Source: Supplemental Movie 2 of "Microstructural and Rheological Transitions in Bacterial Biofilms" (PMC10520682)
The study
The authors use Pantoea sp. YR343, a rod-shaped, Gram-negative bacterium from the poplar rhizosphere, and compare the wild type with ΔUDP, a transposon mutant disrupted in the first gene of the UDP operon, which encodes machinery for making and transporting an exopolysaccharide. They study how cells are arranged in biofilms and the biofilms' mechanical behaviour.

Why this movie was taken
It follows small colonies of, according to the caption number and text, the ΔUDP mutant alone (the frames carry no strain label); a companion movie shows the wild type. Cells grow as 2D colonies confined between a 1.5% agarose pad (M9 minimal medium, 0.5% glucose) and a coverslip. Single-panel phase contrast, 60X oil objective, no fluorescent marker; cells appear dark on a grey background. Images are 5 min apart; the printed clock runs from 0 to 170 minutes. Scale bar 25 µm.

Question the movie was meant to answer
How are the cells arranged within the colonies, and does their spacing change as the colonies grow?

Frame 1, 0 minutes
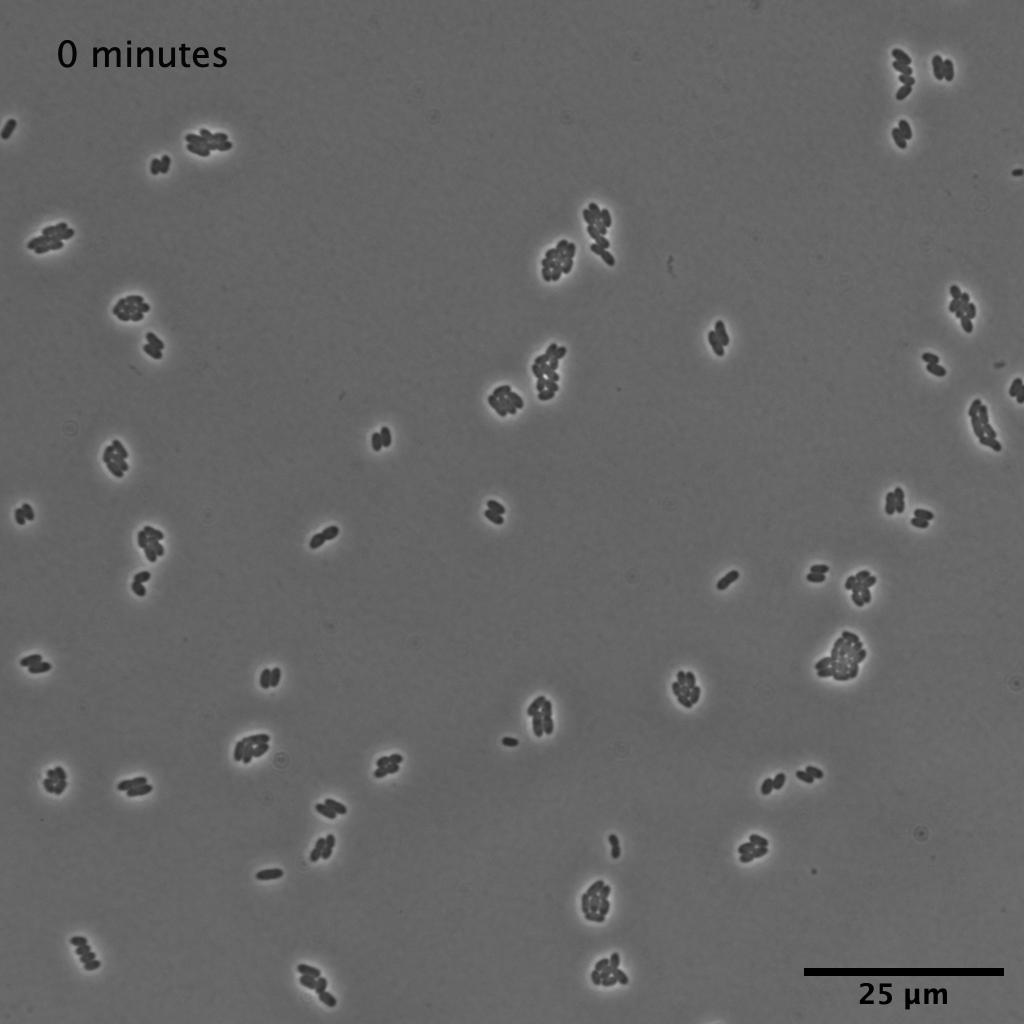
Each *Pantoea* cell is a short rod, here about 2-3 µm long, that elongates, pinches at mid-cell and splits into two daughters. Held flat between agarose and glass, and fed on glucose, the daughters can spread only sideways, so each founder should build a one-cell-thick colony. Growth pushes neighbours apart, while adhesion and friction hold them together. Secreted exopolysaccharide could add a soft layer that keeps cells at a distance. In ΔUDP, the presumed strain here, disruption of the operon should reduce or alter that layer, so the experiment asks whether cells then pack in direct contact and stay that way as they multiply. Phase contrast shows the cell bodies but not the polymer, so any matrix must be inferred from spacing.

The population is already dividing. Single rods, pairs and clusters of up to about a dozen cells lie scattered, probably mostly clones at different generations, though some may have landed together. One rod-like pair is joined end to end at a constriction, in late division or just past it. Many other pairs lie side by side, so daughters probably slide or fold alongside each other soon after separating. Within clusters the cells touch flank to flank, with only tiny gaps where rounded poles meet; phase halos can exaggerate these gaps.

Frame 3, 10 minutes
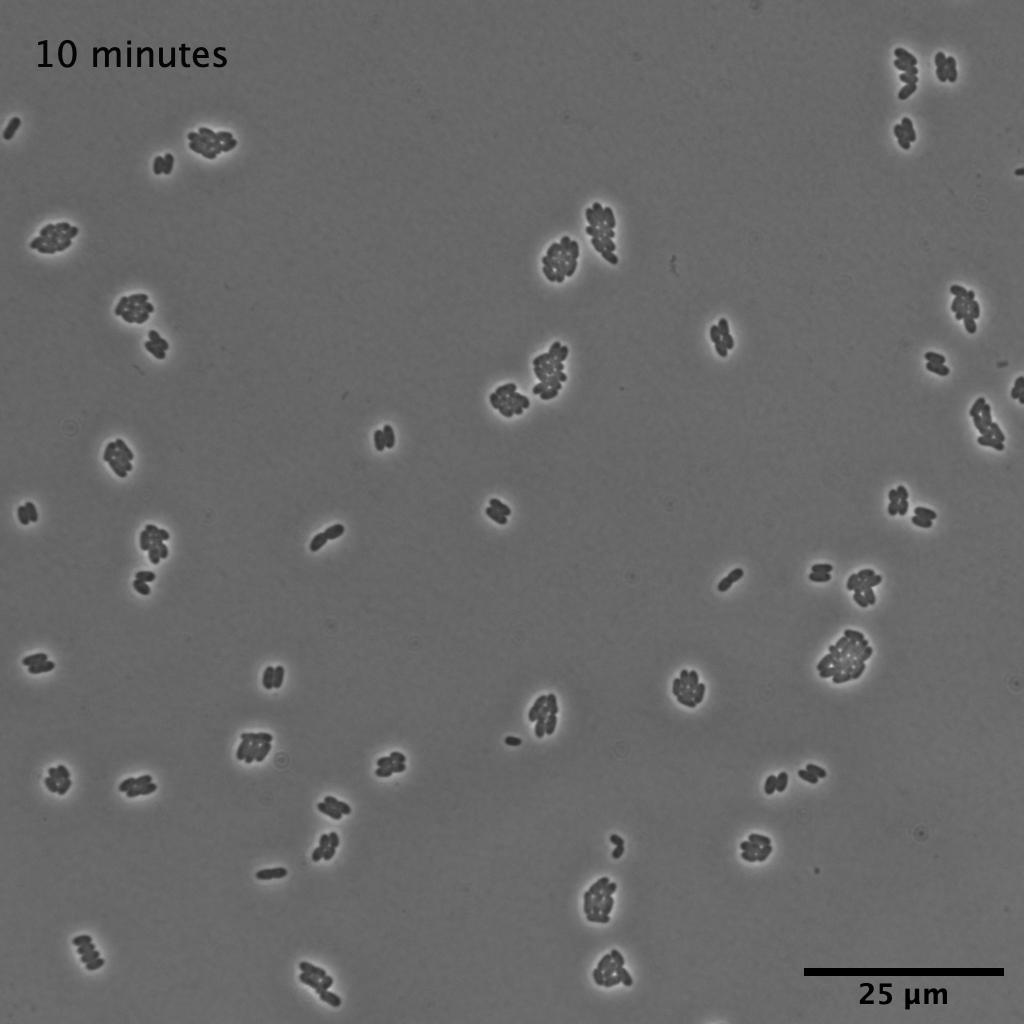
Daughter cells are folding against each other after division, which turns end-to-end growth into side-by-side packing. The clearest case is an isolated, slightly kinked rod near the lower clusters, which bends into a hook at its middle within 10 minutes. This supports the earlier guess about folding. The two halves are probably daughters still joined on one side of the septum, so the last link acts as a hinge as they grow; adhesion or squeezing by the agarose could also draw them together.

Folding is not immediate everywhere: the end-to-end pair noted at the start has lengthened but stays nearly straight. Another single rod has elongated and now pinches at mid-cell, and one side-by-side pair now looks like four cells, or two nearly divided ones.

Clusters also become more compact as they grow. The largest takes its protruding side cells into a rounder outline, and a trailing tail on an upper cluster draws in alongside its neighbours. Flanks remain in contact, with no visible widening of the spacing.

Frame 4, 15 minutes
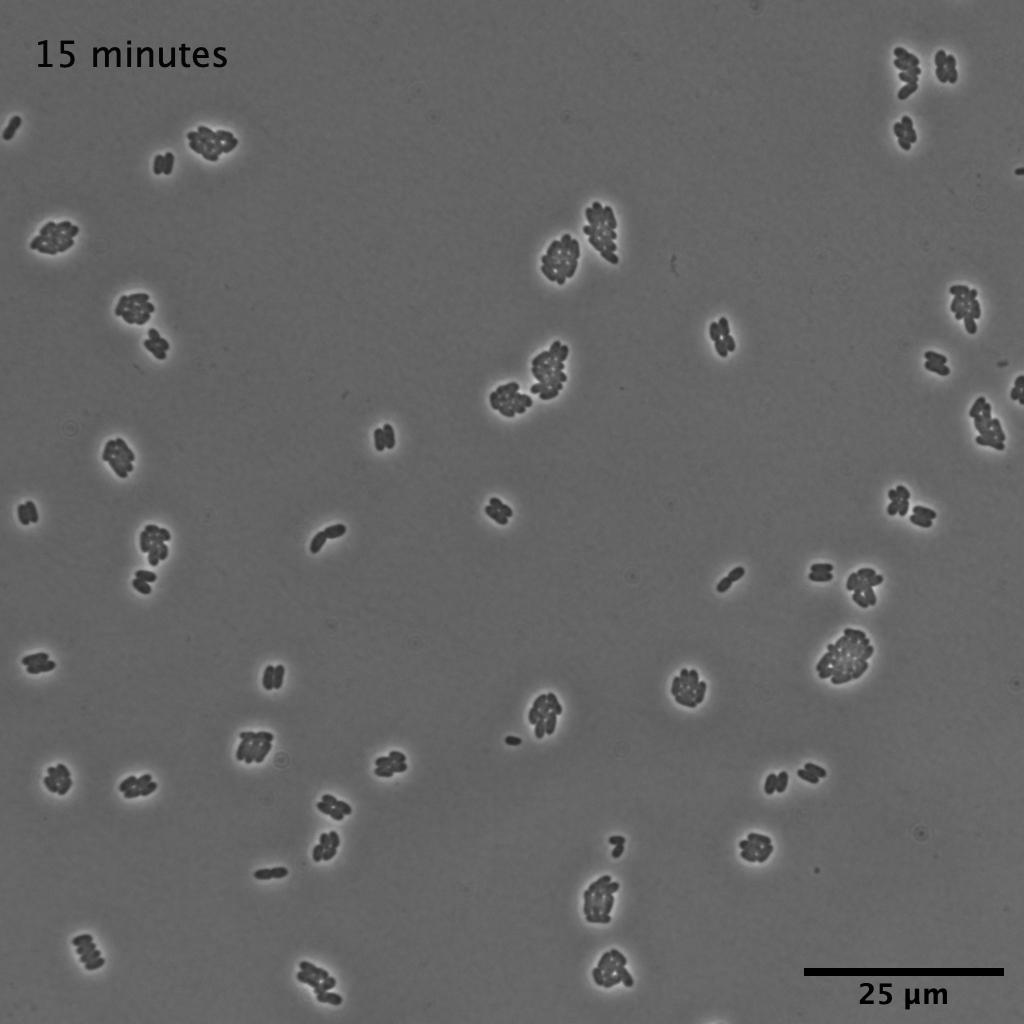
The end-to-end pair that had stayed straight is now folding: its two halves meet at a clear angle at the division site. The earlier hook has tightened too, with its halves more distinct. Both pairs are isolated, so crowding by neighbours cannot be bending them. The force must arise within the pair or from the agarose and glass, which fits the idea of daughters pivoting on a last link at the septum, although adhesion could help close the angle.

Two other lone rods are at an earlier stage. The one already pinched has a deeper waist, and another near the lower clusters now shows a mid-cell constriction, yet both remain nearly straight. Together these cells suggest that constriction comes first and folding follows late in separation.

In a cluster near the lower edge, a trailing cell has swung closer to its neighbours. Elsewhere the clusters enlarge only slightly, and flank-to-flank spacing shows no clear change.

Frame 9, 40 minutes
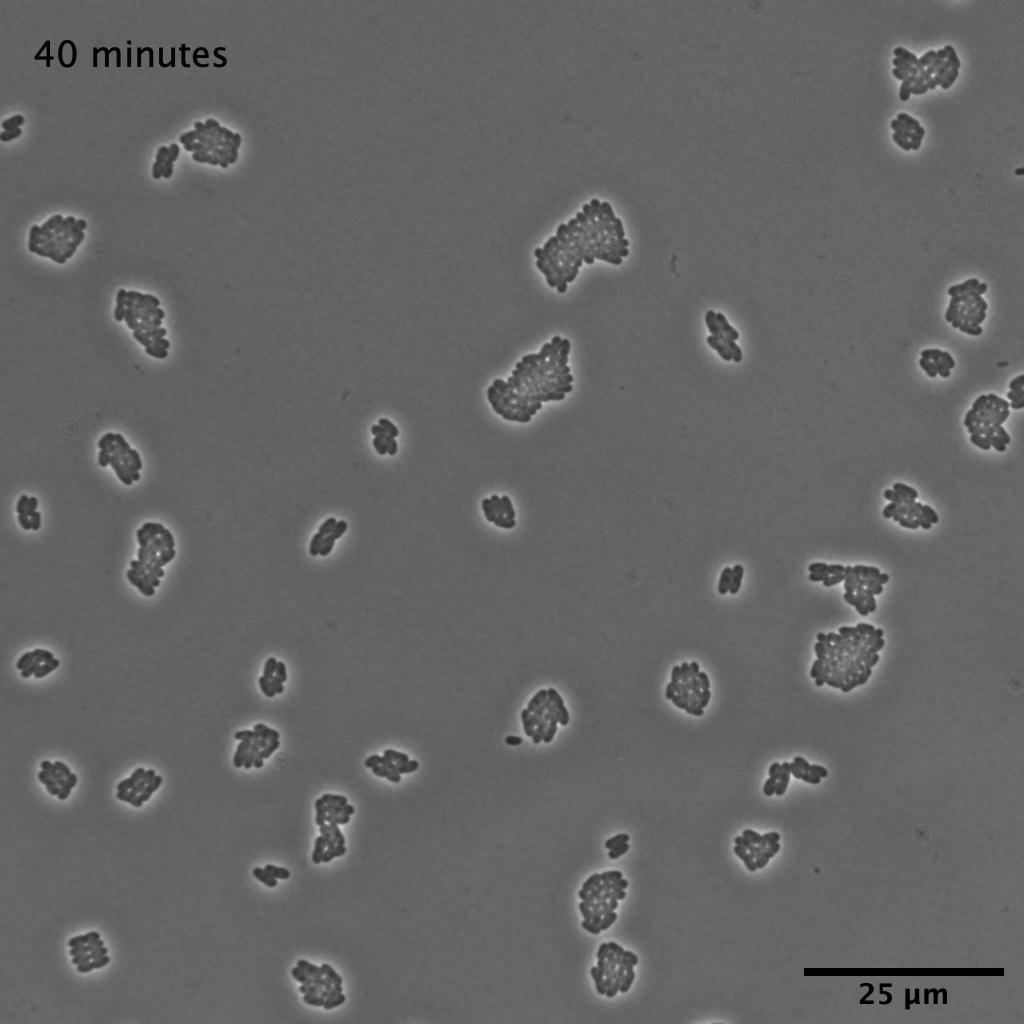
The lone rods finish dividing and end up flank to flank. The deeply pinched rod is still nearly straight at 20 minutes, but by 25 minutes its daughters lie staggered side by side, and then they align. The bent pair and the straight rod near the lower clusters take similar paths. Slow constriction followed by a reorientation within about 5-10 minutes supports a late hinge release, with adhesion or agarose pressure probably holding the daughters together.

Growth also drives neighbouring colonies into one another. Both close pairs of clusters near the centre meet by about 25 minutes, and their contact lines then fill with cells until the seams are hard to find. Several smaller groups join too, so a colony is no longer necessarily one clone. No visible cell-free strip persists between merged colonies, and their interiors show only small gaps between poles, consistent with little spacing polymer, though phase contrast cannot exclude a thin layer.

One short cell beside a lower-centre cluster barely changes and may be dormant or dead.

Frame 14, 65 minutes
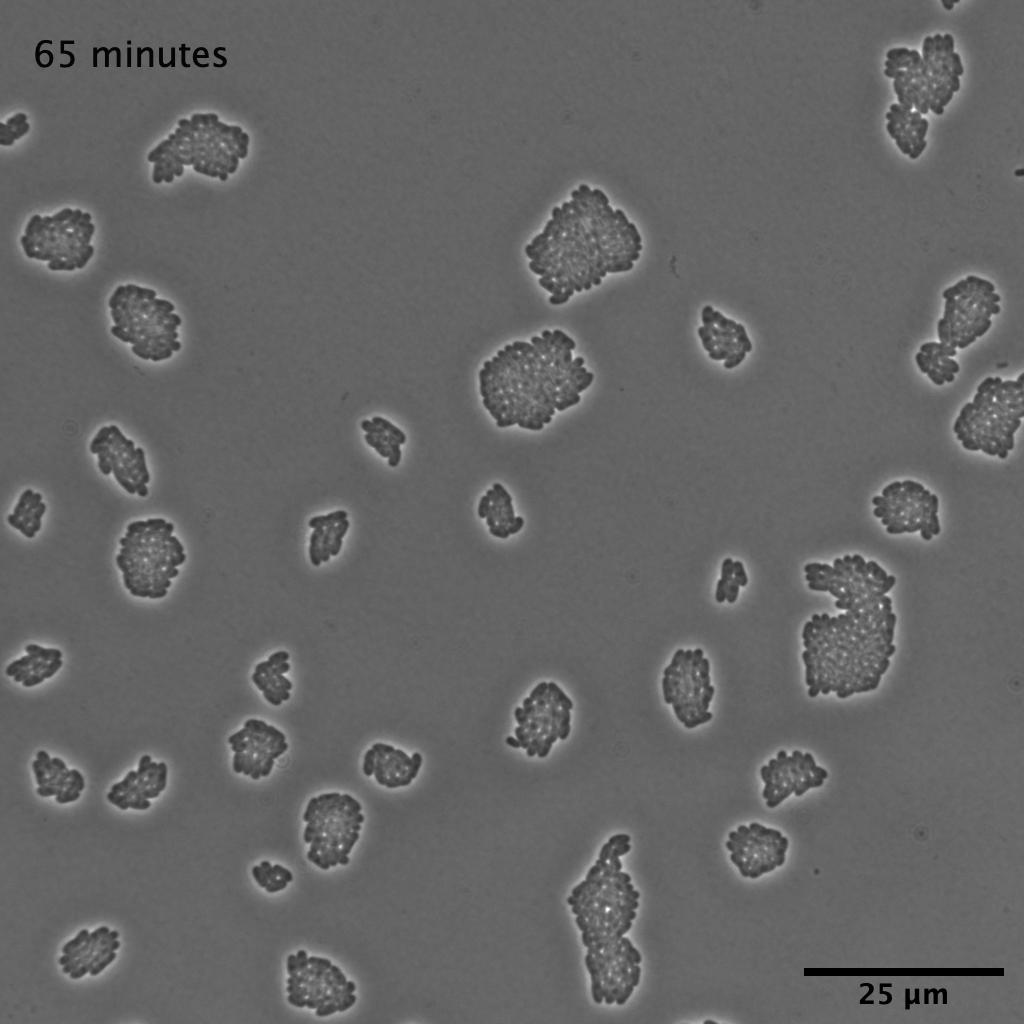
Growth is now joining colonies and reshaping them. The L-shaped cluster and its large neighbour on the right meet at about 45-50 minutes through a narrow bridge, which growing cells widen into a broad neck by 65. A cell-free bay persists beside that neck, so contact does not simply pull the colonies together; growth probably fills such gaps gradually, with friction or adhesion limiting rearrangement. The central merged colonies are further along, having largely filled their notches. At lower centre, two clusters and a small group join into a chain.

In small colonies, side-by-side arrays become staggered or curved as cells elongate and divide, probably because pushing daughters shear or buckle the rows.

Colonies enlarge while their cells stay closely packed; bright gaps remain point-like, so expansion reflects added cells rather than visible spacing. Paler interiors are probably a phase-contrast effect, not cell thinning. The inactive short cell still has not visibly divided, even as its neighbour's edge reaches it.

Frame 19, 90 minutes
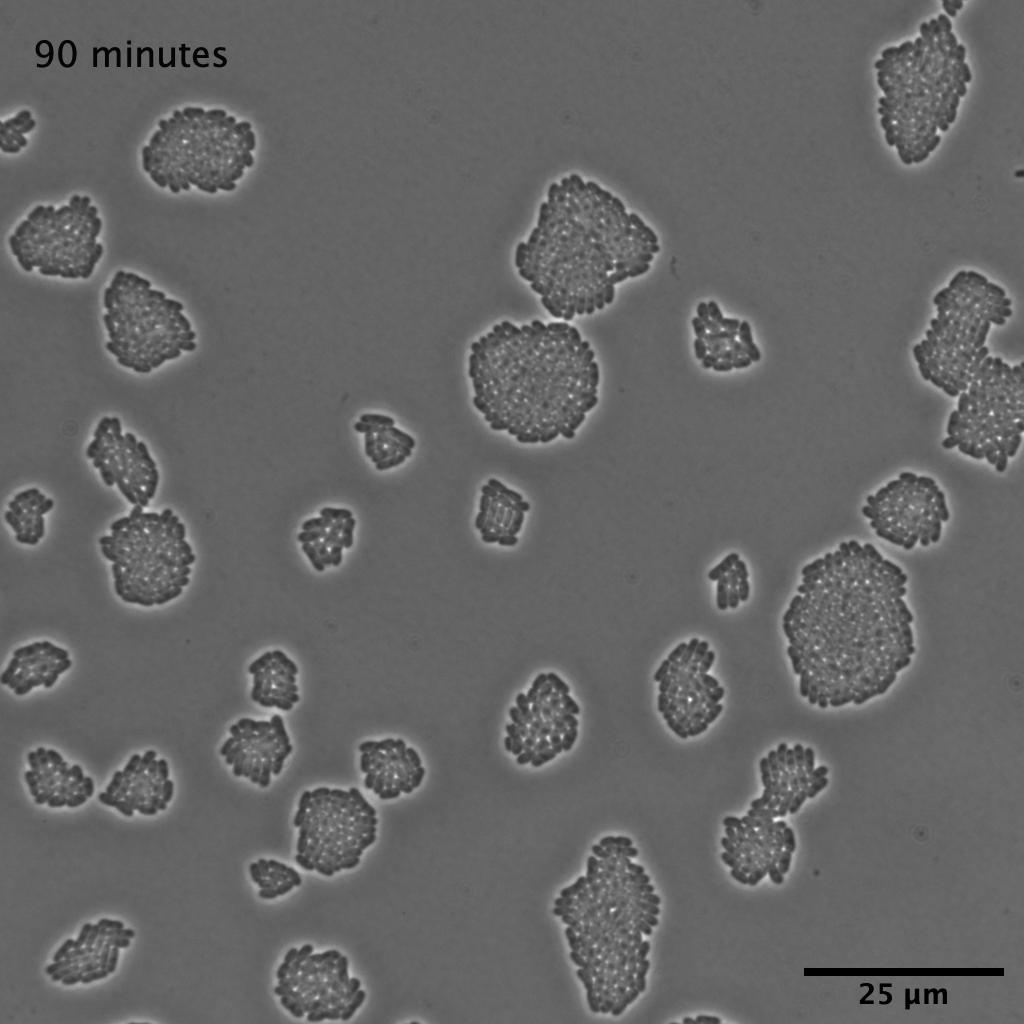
Merged colonies are now rounding up, and growth supplies enough cells to do it. The cell-free bay in the large right-hand colony, which has been shrinking since the lobes met, is still open at 70 minutes, nearly shut at 75 and gone by about 85, leaving a compact oval. In the fastest five minutes it loses roughly 6-7 µm², while the colony adds about 16 µm², its usual 9% or so. The tip of the upper lobe hardly moves; cells emerge from the neck and the lower lobe's corner advances about 1 µm, so new cells are probably being pushed into the bay. Adhesion or agarose squeezing may steer them there, but the speed does not require it. The crescent-shaped colony at upper left loses its notch more slowly.

One cell does move without growing. The inactive short cell, touching its neighbour cluster end-on at 50-60 minutes, is swung round until it lies flank-on by about 80. Its own growth cannot drive this, so expanding neighbours, adhesion or the agarose must turn it.

Rounding is not universal: the upper central colony deepens a cleft between its lobes while it touches the round colony below. Other neighbours also meet, through narrow contacts that have not yet rounded.

Cells remain flank to flank. One small central colony forms brick-like rows, with bright gaps mainly at the poles, so spacing shows no visible increase even as populations rearrange.

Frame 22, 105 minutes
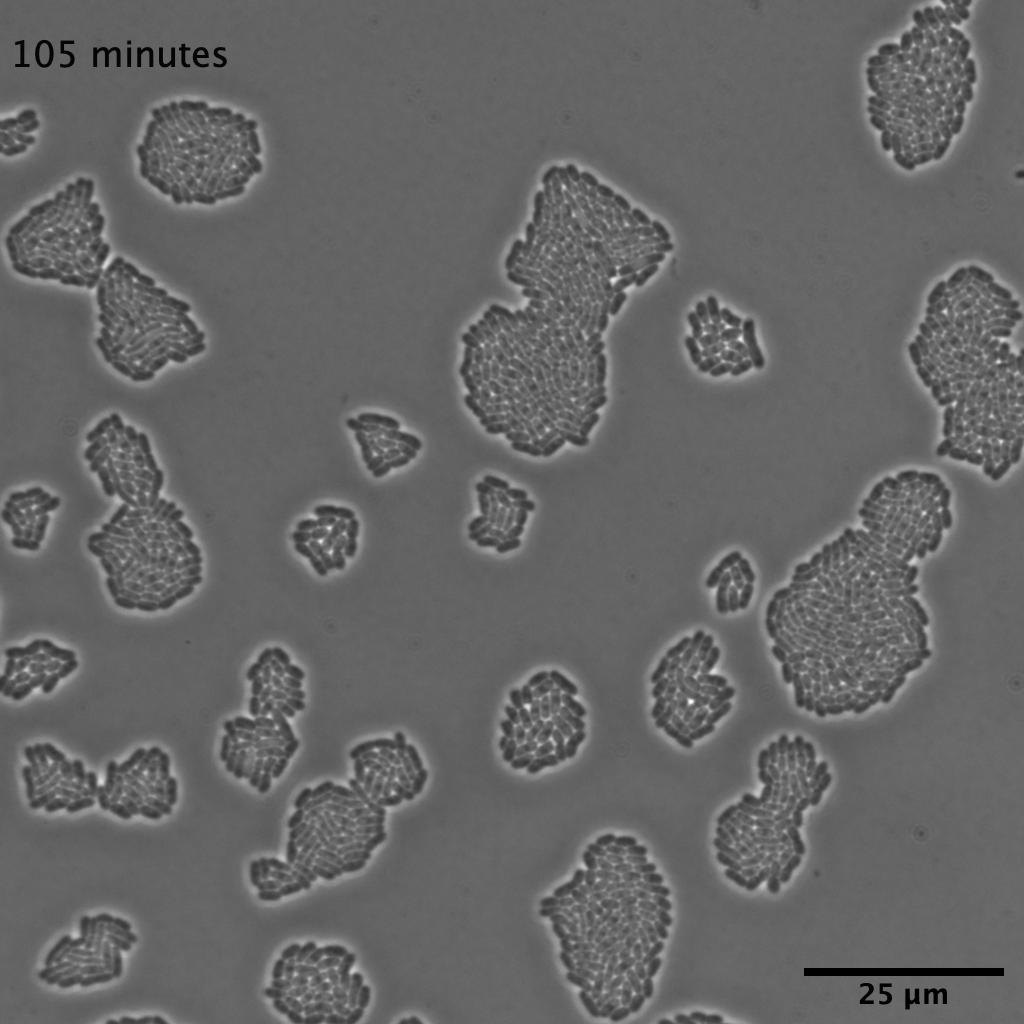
Growth is turning brief contacts between colonies into load-bearing necks. The large right-hand oval and the smaller colony above it are still separated by a thin gap at 95 minutes, but share a neck by 100 and a broader one by 105. The two big central colonies do the same. Colonies enlarge by roughly a third in these 15 minutes while their centres barely move, so expansion probably closes these gaps. The right-edge colony's bay has narrowed to a slit, whereas the upper central cleft persists.

Rods now stand out inside the big colonies, in curved patches that share an orientation and change direction at their borders. Growing rods probably align with neighbours, while pushing shears and buckles the rows; one lower-left colony has bent into a chevron. The thin bright outlines appear in large and small colonies alike, so they probably reflect a focus shift rather than new matrix or wider spacing. Flanks remain close, and the larger gaps still lie mainly at poles.

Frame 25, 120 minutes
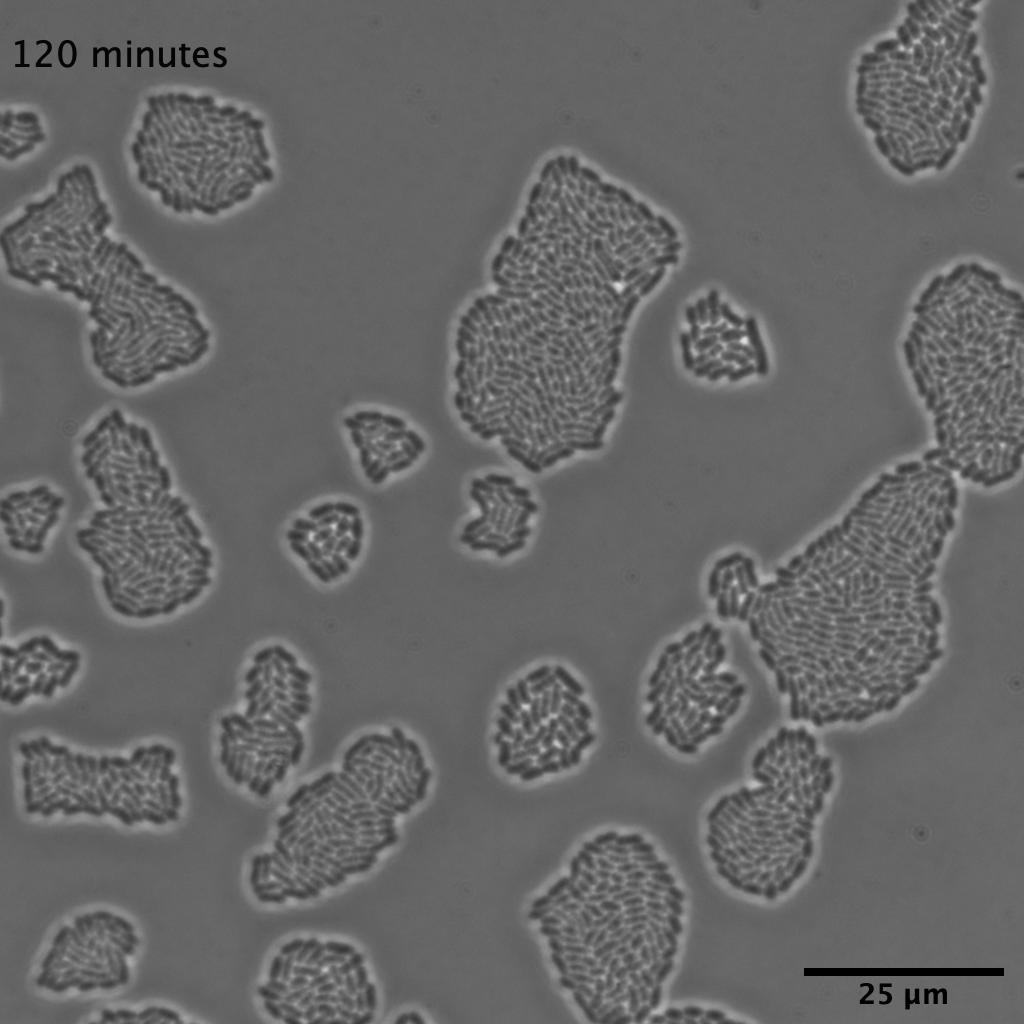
Merged colonies are behaving somewhat like viscous droplets, as their necks widen and their outlines smooth. The bow-tie pair at lower left still shows a seam at 110 minutes but is joined at 115, and by 120 it is a nearly straight-sided bar. Its outer ends move apart by only about 1 µm in 15 minutes, yet it gains about 7% in area every five minutes, mostly across its width. Growth therefore supplies ample cells for the neck, and much of it is directed sideways and into the notch; adhesion or agarose squeezing may help steer cells there. The upper-left pair likewise widens from a point contact, the right-edge slit closes, and the lower-left chevron folds into a compact fan.

The upper central cleft, which had persisted, has largely closed, leaving a small bright pocket where rods have not packed together.

The large right-hand colony advances on its neighbours, making narrow contacts with the small cluster beside it and the right-edge colony by 115. That small cluster barely moves, so the large colony's expanding edge did most of the work.

Inside, curved patches of aligned rods persist across former necks. Flank spacing shows no visible increase, again consistent with little spacing polymer.

